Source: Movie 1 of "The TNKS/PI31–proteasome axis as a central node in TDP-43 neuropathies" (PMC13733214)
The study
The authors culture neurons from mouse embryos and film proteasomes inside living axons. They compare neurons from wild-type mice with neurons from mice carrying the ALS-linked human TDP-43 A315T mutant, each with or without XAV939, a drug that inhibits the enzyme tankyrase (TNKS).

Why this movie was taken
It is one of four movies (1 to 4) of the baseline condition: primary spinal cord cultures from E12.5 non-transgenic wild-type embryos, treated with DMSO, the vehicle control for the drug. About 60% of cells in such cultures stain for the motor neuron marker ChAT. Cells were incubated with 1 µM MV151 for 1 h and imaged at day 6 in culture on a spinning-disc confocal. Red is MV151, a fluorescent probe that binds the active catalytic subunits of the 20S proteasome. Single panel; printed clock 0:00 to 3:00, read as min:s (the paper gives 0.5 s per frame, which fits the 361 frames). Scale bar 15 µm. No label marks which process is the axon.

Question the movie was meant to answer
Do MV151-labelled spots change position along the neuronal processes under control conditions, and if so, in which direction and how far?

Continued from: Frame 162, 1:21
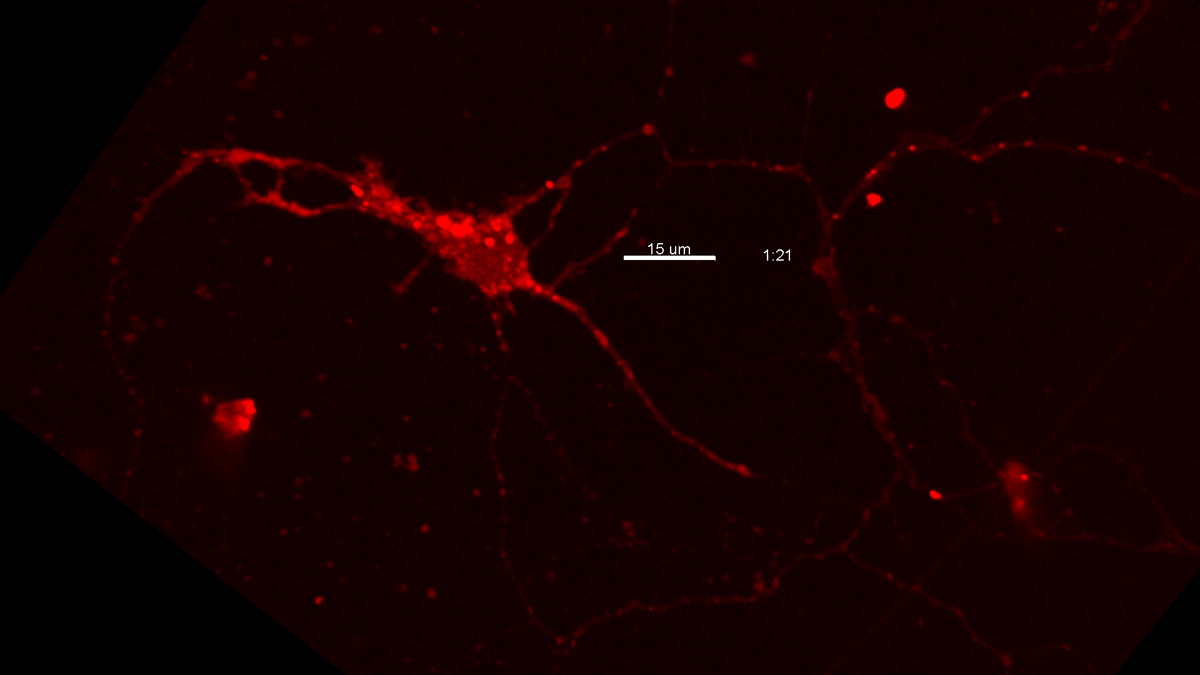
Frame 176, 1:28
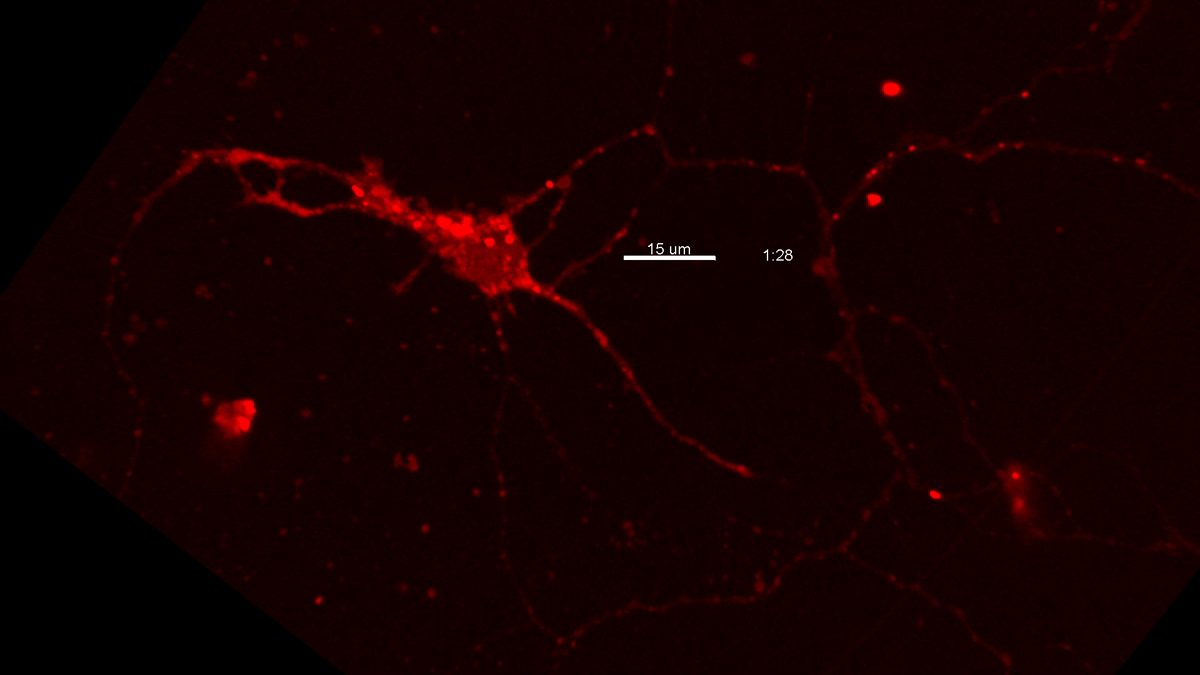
A proteasome-laden punctum is still being hauled away from the fork, and a parked one on its route does not stop it. The traveller covers about 9 µm in some 7 s, mostly at 1.2 to 1.7 µm/s, overlaps a stationary punctum around 1:25, emerges beyond it and slows in the last second or so. An identity swap during the overlap is possible. If it is the same cargo, it has gone about 18 µm one way since leaving the earlier meeting point, which fits one motor type dominating.

Behind it, two puncta that had been parked beyond the fork each shift about 1 µm toward it, mostly in the last few seconds. A punctum parked between them does not move, so the neurite is not sliding and each mover probably engages its own motor.

On the long thin process that leaves the soma, a second faint punctum runs about 9 µm outward. On the bridging process, the punctum that left the corner gains nearly 2 µm toward the soma. The close pair, the stalled punctum near the junction and the side-branch punctum stay parked.

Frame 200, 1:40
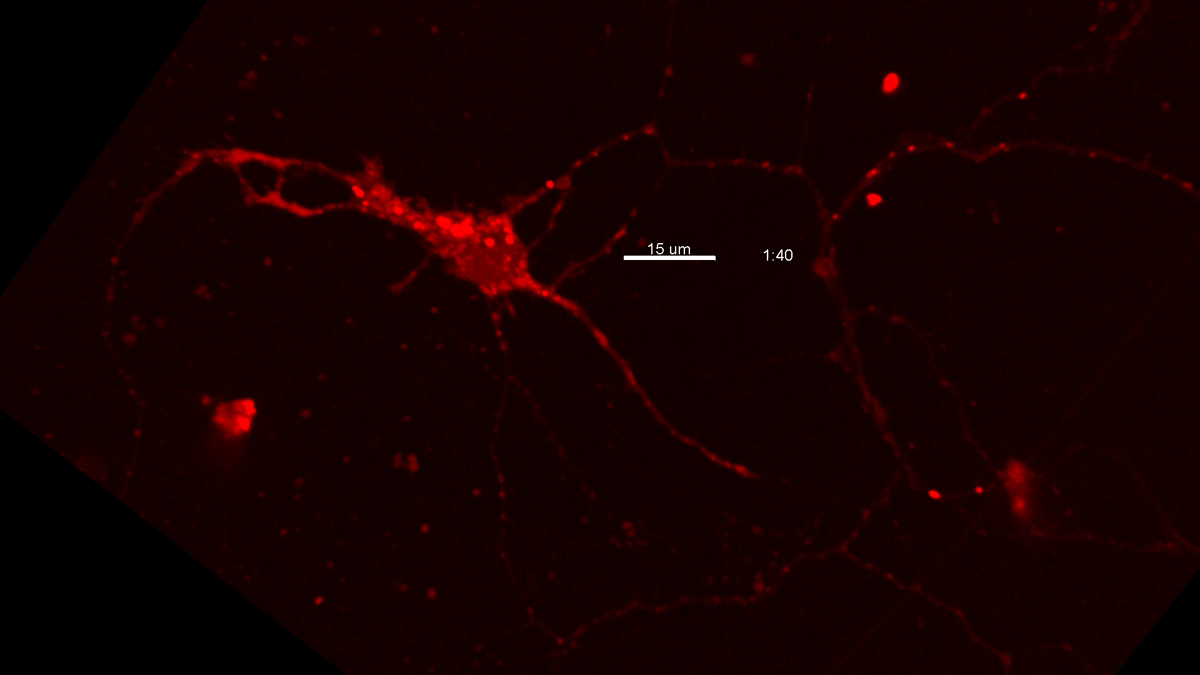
Proteasome-laden puncta again cross in opposite directions on the distal branch. The traveller leaves its slow phase and covers about 9 µm farther from the fork, at roughly 0.5 µm/s at first and near 1 µm/s later. If its identity held through the overlaps, it has now gone about 27 µm one way since the meeting beyond the fork. The parked punctum it passed starts after about 1:34 and runs 4 to 5 µm toward the fork at about 0.7 µm/s, so its long halt was reversible.

Of the two puncta that had begun to shift, one creeps about 3 µm to the fork and slows there, and the other closes 2 to 3 µm onto the fixed one between them. Their separate timing favours individual motor engagement.

A punctum emerges from the diffuse body, on the side opposite that where the field-edge mover had disappeared, and covers about 6 µm before slowing near a fixed bright neighbour. It is probably the same cargo passing the body on the same process. Toward this soma, the inward puncta on the bridging process gain about 2 µm each. The close pair, side-branch punctum and soma pool stay put.

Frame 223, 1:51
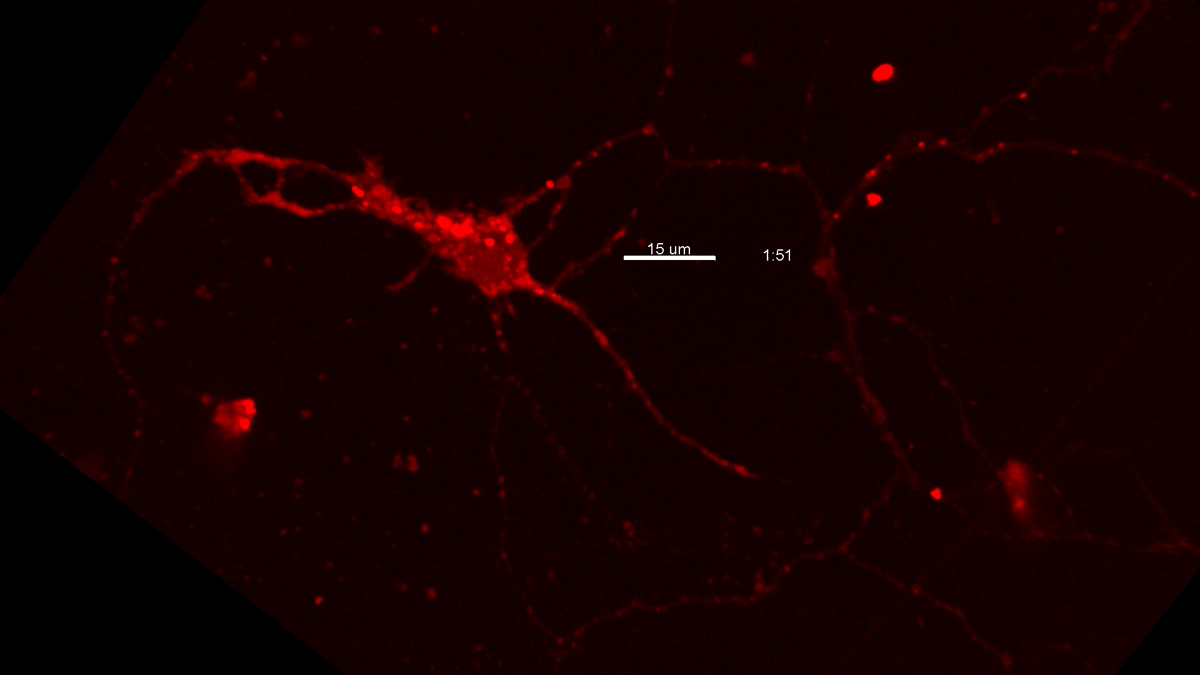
Near the fork, proteasome-laden puncta are mostly finishing runs and parking, while a cargo from the field edge reaches another labelled spot. The punctum that came past the diffuse body covers a further 6 to 7 µm at close to 1 µm/s and overlaps its fixed bright neighbour by about 1:48. If it is the field-edge mover, it has come about 50 µm one way. The two may have docked, but the earlier overlap that came apart warns against calling this a merger.

Beyond the fork, the recently restarted punctum advances about 3 µm toward it in two short bursts separated by a pause, then stops for the last 6 s, as a motor that repeatedly disengages would behave. At the fork, one punctum creeps just over 1 µm trunkward and stalls, while another on the trunk side starts late and moves about 1.5 µm toward it. Their convergence again favours independent motor engagement over neurite sliding.

The traveller on the distal branch has run out of the field. On the process leading to this soma, three separate puncta advance about 2 to 5 µm inward. The close pair, side-branch punctum and soma pool hold still.

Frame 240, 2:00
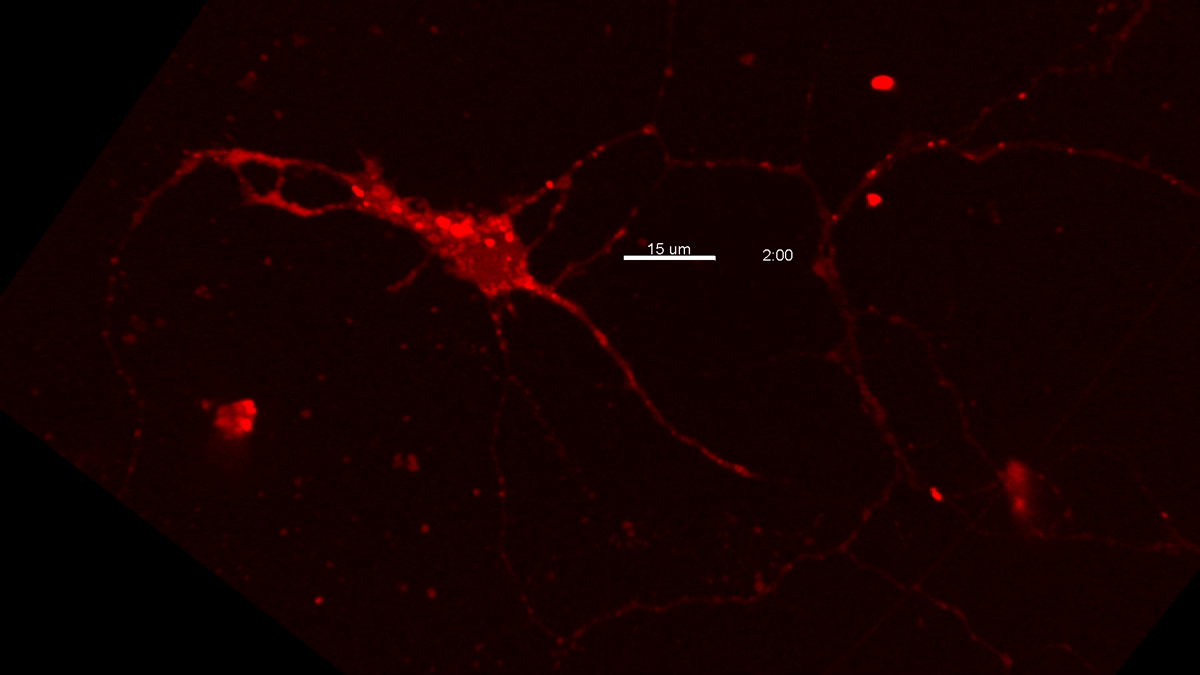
Near the fork, most proteasome-laden puncta are now parked, but traffic continues on other processes, so the lull is local. On the trunk side of the fork, the late starter covers about 1.5 µm more toward the fork by about 1:54, roughly 0.5 µm/s. It then holds for some 6 s about 2 µm short of its neighbour. That neighbour hardly moves, which again fits a cargo engaging and releasing its own motor or tether.

Beyond the fork, one of two close puncta appears to separate from its fixed partner and slide roughly 2 to 3 µm to the bend beside the fork, then stays there. Cargo has paused at this bend before. Docking sites or disrupted microtubule tracks could explain that, but the evidence is thin.

Farther out, a newcomer from the field edge moves about 4 µm toward the fork. A second punctum follows the route past the field edge toward the diffuse body, covering about 5 µm. On the long thin process leaving the soma, the second faint punctum runs some 9 µm outward, while on the bridging process one gains about 1.5 µm inward. The close pair, the side-branch punctum and the soma pool stay put.

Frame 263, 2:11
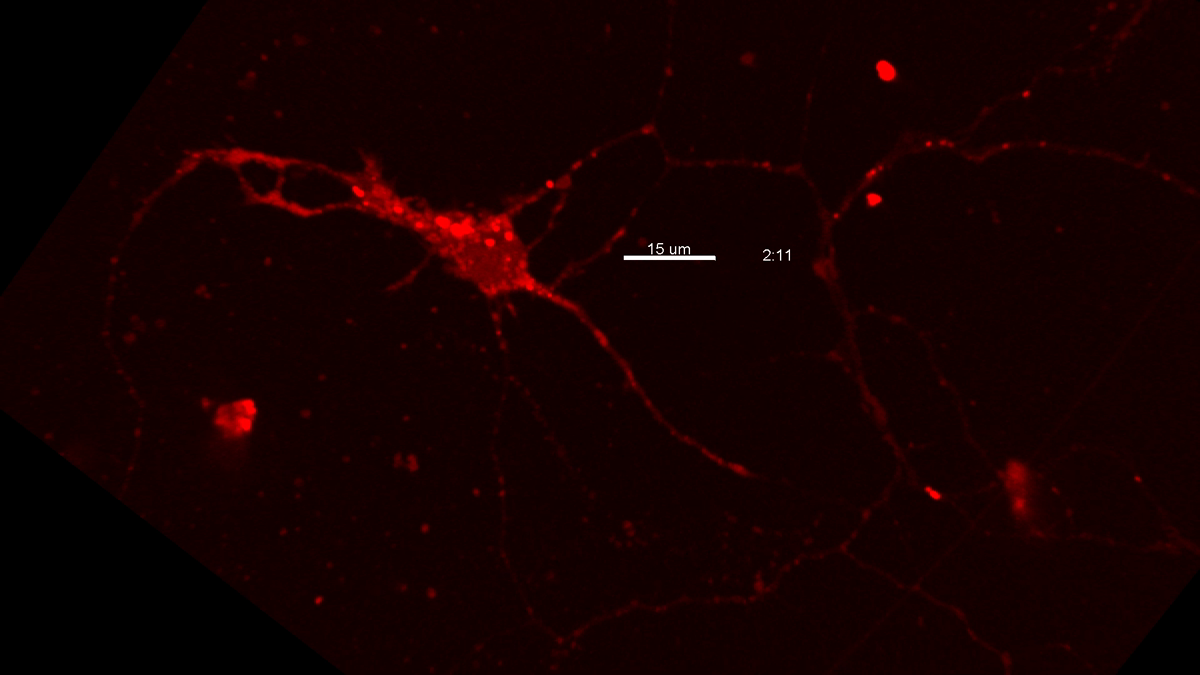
The quiet spell around the fork proves temporary: several parked proteasome-laden puncta re-engage transport, each on its own schedule. Beyond the fork, the outer punctum runs about 4.5 µm toward it at roughly 0.4 µm/s. The next punctum inward and one on the other arm shift only about 0.7 µm the opposite way, so a uniform slide of the neurite cannot explain the run. The punctum parked at the bend appears to leave by about 2:04 and creeps in beside the stationary punctum near the fork, so the bend was a reversible pause site, not lasting docking.

On the trunk side, the stalled punctum holds until about 2:05, then creeps 2 µm up to the anchored close pair. Crowding again builds where cargo stops, though proximity does not show fusion.

On the faint process beyond the diffuse body, the newcomer from the field edge comes another 7 µm nearer that body, then pauses. It follows the route of the earlier field-edge mover. On the bridging process, one punctum passes a parked neighbour and gains about 4 µm toward this soma. The soma and side-branch pools stay put.

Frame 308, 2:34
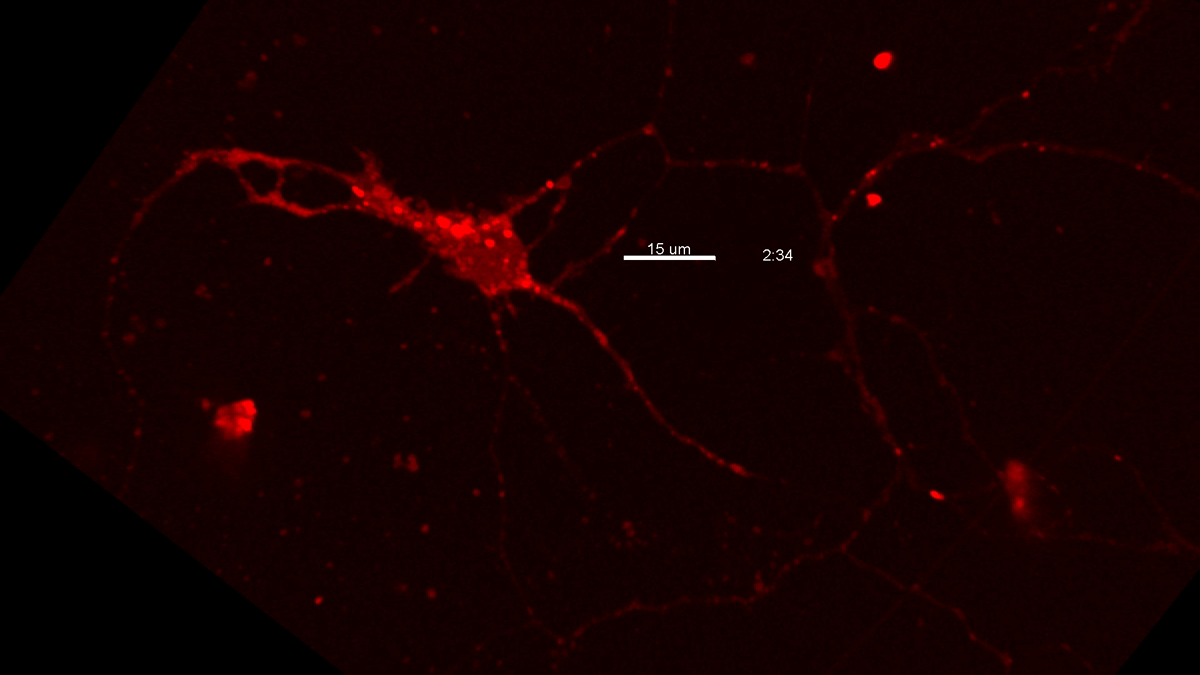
Proteasome-laden puncta keep slipping past or out of crowded stops, mostly at slow, interrupted speeds. Beyond the fork, two puncta about 6 µm apart converge over nearly 20 s, then separate to about 3 µm by 2:34. They either crossed or the outer one reversed. Opposing creep on one neurite again favours independent motor engagement, although the slow phase could include passive drift of tethered cargo.

On the trunk side, a punctum leaves the close pair by about 2:26 and creeps roughly 3 µm trunkward. Two puncta remain there, so the earlier arrival probably passed through rather than docking. At the fork, a dim punctum emerges from the group, moves about 4 µm trunkward, then nearly pauses.

On the lower trunk, a punctum separates from the bright body that the field-edge cargo had reached and travels about 8 µm toward the swelling, faster late. It may be that cargo resuming after a pause. Behind it, the second field-edge punctum moves several micrometres toward the diffuse body. On the bridging process, one punctum covers about 6 µm to a swelling close to this soma, the clearest inward delivery so far. The soma and side-branch pools stay put.

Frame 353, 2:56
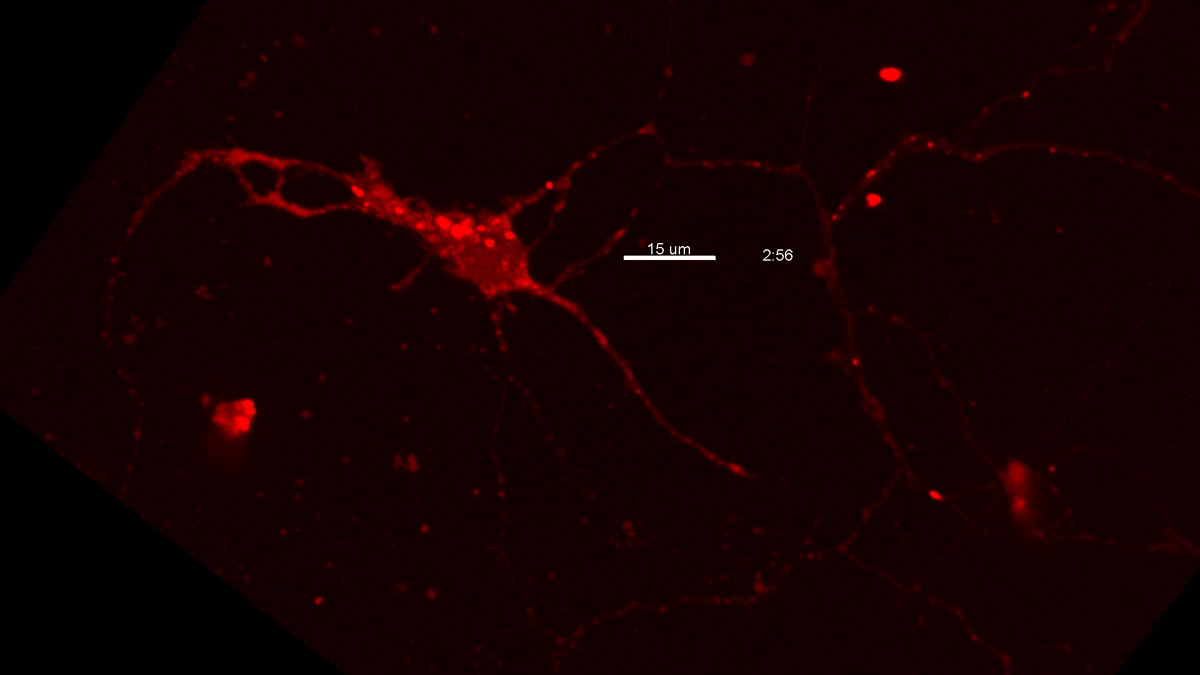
One proteasome-laden cargo now makes a long run up the lower trunk while several others creep toward the fork. The punctum that left beside the bright body travels about 16 µm farther toward the swelling, peaking near 1 µm/s, slowing to about 0.4 µm/s through the thickened stretch, then recovering. With its earlier 8 µm, that is about 24 µm one way, strong evidence for processive motor transport with variable load or brief disengagement.

Beyond the fork, two puncta cover roughly 7 and 9 µm toward it at about 0.4 µm/s, while one between them shifts about 1.5 µm away and then parks. That neighbour again rules out a sliding neurite.

At the fork, one of a pair leaves late and moves about 4 µm trunkward. Near the junction, another creeps 2.5 µm and slows short of a stationary punctum.

The second field-edge punctum covers about 11 µm toward the diffuse body with one pause, repeating the first one's route. Two faint puncta move away from this soma: one along the long thin process, and one that has left the thick process at the opposite pole at about 1 µm/s. The anchored pair and soma pool stay put.

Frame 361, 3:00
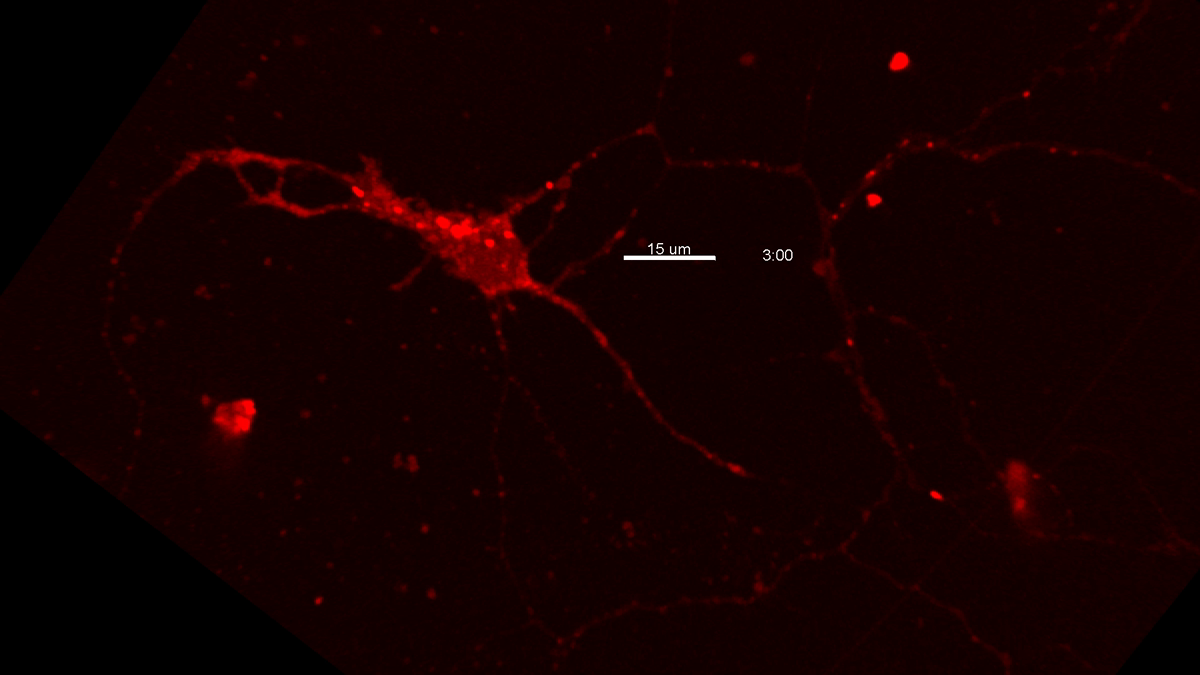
The lower-trunk cargo is still under way as the recording ends, now slowing as it nears the swelling. It covers another 3 to 3.5 µm, near 1 µm/s at first and about half that or less in the last second or so, bringing its tentative one-way total to about 27 µm. Beyond the fork, two proteasome-laden puncta creep about 0.5 to 2 µm toward it, while a punctum between them holds still, again favouring individually engaged motors. The second field-edge punctum closes about 5 µm to the diffuse body. The close pair, side-branch punctum and soma pool stay put.

Under control conditions, then, most labelled proteasomes remain parked, while a minority move intermittently in both directions, at roughly 0.2 to 1.7 µm/s with brief faster bursts and runs from a few micrometres to several tens. Where a process traces to this soma, sense can be given: faint puncta ran outward along the long thin process, and brighter ones crept inward along the bridging process. Kinesin and dynein are the likely movers, but the movie does not identify them. Without an axon marker, axonal outward and inward shares cannot be assigned; nor does movement show whether the carried units are free proteasomes, clusters or membrane-bound cargo.

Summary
This wild-type neuron keeps most MV151-labelled proteasomes in its soma and thick proximal processes, while thin neurites, some perhaps from other cells, carry discrete puncta. Over three minutes most of this pool stayed put, and a minority of puncta moved in stop-and-go runs. Runs toward the fork began by 0:03, and by 0:12 puncta moved both ways in one bundle. Oppositely moving puncta passed each other by 0:58. One cargo, pieced together through overlaps, went from the junction through the fork and out of the field between 0:26 and 1:41, about 65 µm. Another came in from the opposite field edge, passed a diffuse body and reached a bright one by 1:48, about 50 µm; a punctum then left that body up the lower trunk, covering about 27 µm by 3:00. On processes joined to this soma, faint puncta ran outward along a long thin process, while brighter ones crept inward along the process bridging to the junction. Fixed neighbours and opposing moves rule out neurite sliding as a general explanation. Individual cargoes probably engage and release microtubule motors, with kinesin and dynein the likely ones, though neither is labelled here.

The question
The movie answers most of this. Labelled spots clearly change position under control conditions: puncta beyond the fork are rearranged between 0:00, 0:26, 1:21, 2:00 and 3:00, while the close pair near the junction keeps its place. They travel both ways, from 1–2 µm creeps to runs of several tens of micrometres, mostly at 0.2–1.7 µm/s. Opposing motion is best supported at 0:12 and 0:58, and long runs at 0:58–1:40 and 2:34–3:00. Direction relative to this soma can be given on two processes. Two faint puncta ran outward along the long thin one, each for roughly 60 µm before its path joins other neurites, at 1–1.6 µm/s when moving. Several brighter puncta moved inward along the bridging process; one covered about 32 µm and reached a swelling near the soma by about 2:20, averaging only 0.2–0.3 µm/s. In the bundle beyond the junction, outward and inward remain unassigned. No axon is marked, fasciculation is possible, the longest distances depend on identity through crowding, and one cell gives no population average.

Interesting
1. On soma-connected processes, outward puncta were faint and fast, while inward ones were brighter and slower (0:03–2:34). The two may be different carriers, for example small transport units outward and larger, perhaps degradative, organelles inward, or the processes may simply differ in kind. Confidence is moderate for the difference, since few puncta were seen, and low for its cause. Axon and microtubule-polarity markers with lysosomal and tagged 20S labels would separate these.

2. Puncta passed or overlapped parked ones and later separated (0:58, 1:21, 1:28), and paused at the fork and its bend before leaving (1:16, 2:00–2:11). Stops need not block the route; separate tracks or fasciculated axons could explain this. Confidence is high for close passage, and low for the mechanism. Sparse two-colour labelling with super-resolution microtubule imaging would help.

3. Some puncta parked reversibly, while the close pair near the junction held its place throughout, even as another punctum joined and left it (2:11–2:34). One side-branch punctum ran about 4 µm out and later back to the same spot (0:42, 1:16). The pair may be anchored proteasomes, or probe trapped in a stationary lysosome. Confidence is high for the difference, and low for its cause. Tagged 20S subunits imaged with lysosomal and membrane markers, plus photobleaching of the pair, would test this. Tagging would also show whether MV151's inhibition itself alters movement.

